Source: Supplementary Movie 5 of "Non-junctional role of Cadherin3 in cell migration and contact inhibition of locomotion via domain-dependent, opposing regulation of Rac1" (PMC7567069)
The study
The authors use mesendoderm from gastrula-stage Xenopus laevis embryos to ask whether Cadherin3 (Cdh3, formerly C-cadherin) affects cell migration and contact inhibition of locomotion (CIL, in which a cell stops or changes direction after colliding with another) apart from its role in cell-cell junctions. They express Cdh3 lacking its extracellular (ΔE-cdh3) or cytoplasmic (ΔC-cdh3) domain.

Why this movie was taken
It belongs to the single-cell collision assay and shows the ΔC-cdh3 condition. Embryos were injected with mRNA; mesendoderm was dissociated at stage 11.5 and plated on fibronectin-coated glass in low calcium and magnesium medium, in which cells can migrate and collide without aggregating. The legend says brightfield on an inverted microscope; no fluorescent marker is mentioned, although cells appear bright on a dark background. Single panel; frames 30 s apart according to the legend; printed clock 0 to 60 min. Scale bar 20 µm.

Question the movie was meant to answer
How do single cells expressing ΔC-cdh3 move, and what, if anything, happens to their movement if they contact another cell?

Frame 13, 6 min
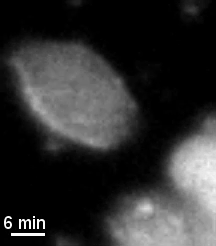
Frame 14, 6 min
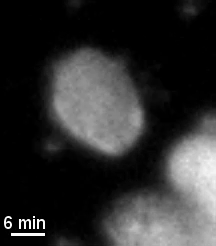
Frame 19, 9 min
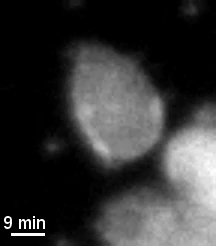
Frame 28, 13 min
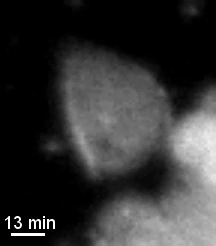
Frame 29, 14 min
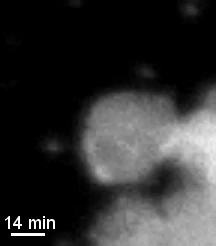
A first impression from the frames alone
Collapse seems to occur at a similar spread length, with or without contact. In the frames, the cell spreads and dims over many frames. It then loses one end within a single 30 s step at 13→14, 28→29 and 47→48. By rough estimate from the contact sheets, its longest dimension just before each collapse is similar, about 80-90 µm, although the contact state differs: none, one partner, then two partners. The intervals are 7.5 and 9.5 min. Inference: a length- or tension-limited relaxation cycle of spreading, overload and adhesion failure could set when the cell recoils, while contact might bias only which end lets go. The first two releases are at the free end and only the third is on the contacting side. If so, counting sudden recoil after contact as CIL would overestimate CIL in this assay.

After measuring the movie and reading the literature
Migrating frog cells snap back without being touched
In three movies, four isolated frog embryo cells stretched slowly and then snapped back within about 30 seconds while touching nothing, and two of the four also snapped back from similar lengths while touching neighbours; that stretch triggers the snap is not shown.

First, what is missing: timing by length or tension is not shown, and the one test possible here went against a fixed threshold. Cells passed a given length or area anywhere from zero to five frames before recoil, and area was larger just before the second recoil than at it. Force, adhesion and myosin cannot be tested in these movies. A stretch-matched comparison in one wild-type cell found no effect of contact (3 of 24 free frames, 1 of 13 contact frames, p = 1.0) but has almost no power.

What is seen: the ΔC-cdh3 cell spreads, then loses one end in a single 30 s step, three times. The steps are not splices. Partners number none, one and two. Lengths just before are 83, 81-87 and 92 µm; the third outline is drawn by hand. Each step moves the centroid by 13-24 µm, more than the net movement between steps; only the last is away from the partners.

Across four brightfield movies, 4 of 7 tracked cells recoil with no contact: the ΔC cell, two wild-type cells and a ΔE cell. Ten recoils were counted: six free, three in contact and one at contact onset. One wild-type cell recoils free from 52, 52 and 58 µm and touching from 54 µm. So similar lengths with and without contact are seen in two cells only. The wild-type cell later reached 59 µm without recoil, and both wild-type cells dwelt near their recoil lengths for minutes. Saturating spread with random release explains this at least as well as a size limit. The ΔC cell showed no like recoil for the last 37 minutes, though it is partly clipped by the frame.

Contact may still matter. The contacting side let go in the third ΔC event and in one wild-type event, and another wild-type cell recoiled as contact began.

The paper uses this cell as its ΔC collision example and reports frequent turning without contact, but none of its five figures plots recoil length or a contact-free recoil rate. It scores positions five minutes before and after contact. Recoil intervals were 4.75-10.5 minutes, so by inference spontaneous recoils often fall in that window and add scatter. Opposite mean angles in ΔE and ΔC cells are not explained by this, and an overestimate of CIL is not established.

The nearest paper I opened shows adhesion loss at contacts and tension build-up in neural crest CIL. What remains is a small, cautionary case: contact-free recoils in four mesendoderm cells.

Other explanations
1. Spread saturates and release is random (about 50%). For: long dwell before release in ΔC cycles 1-2 and in both WT cells. Against: ΔC cycle 3 was still lengthening. Similar lengths then follow by default.
2. Timer or refractory period (about 15%). For: intervals 7.5 and 9.5 min (ΔC). Against: WT right 4.75, 5.75, then 10.5 min; no fourth ΔC recoil seen in 37 min, partly clipped.
3. Contact triggers some recoils (about 50% for the third ΔC event; compatible with the main reading). For: contacting side lets go and the cell jumps 23.5 µm away; the WT right cell also releases its contacting end at 51→52 and the WT left cell recoils at contact onset. Against: ΔC contact had lasted minutes; recoils occur without it.
4. Artefact or splice (under 3%).
5. Weakly adherent or deteriorating ΔC cell (about 25% contributor): stays round later. Does not cover WT and ΔE.

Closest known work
PMC5988567 (opened at passages): nearest. Xenopus neural crest on traction gels: adhesions disassemble at the contact, traction there falls, tension builds across the contact and drives separation; single cells are a control (n = 17 for traction), and ablating protrusion adhesions causes recoil. Same: adhesion loss and recoil in CIL. Differs: contact-triggered, N-cadherin-dependent, other tissue. Left as new here: contact-free recoils, and similar pre-recoil length with and without contact, in dissociated mesendoderm; I did not see these in the passages read.
PMC7567069 (source, opened): frequent turning without contact; no recoil lengths.
Not opened, abstracts only: PMC4398973 (haemocyte collision stages), PMC5436877 (lamellipod spread-contract and ECM signalling), PMC11062138 (1D migration morphodynamics review), checks. Stick-slip migration on lines is recalled only; a check did not retrieve it.

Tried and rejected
Trackers that merged the ΔC cell with partners, or lost cells in contact, were discarded; hand-drawn outlines and a new watershed replaced them. Movie 4 contact outlines include partner or a masked clock, so its contact lengths and frame-44 drop are unused. WT right 60→61 (49→42→49 µm) is an outline flicker: the images show no recoil. WT left 9→11 (43→38 µm) and WT right 89→90 (54→50 µm) fell short of the >5 µm per 30 s rule and are not counted. WT left 38→40, omitted from my first report, is real in the images and is now counted. Circular-shift p = 0.02 is given no weight: only long cells can shorten. My earlier wording that all three ΔC recoils followed a flat plateau was wrong for the third.

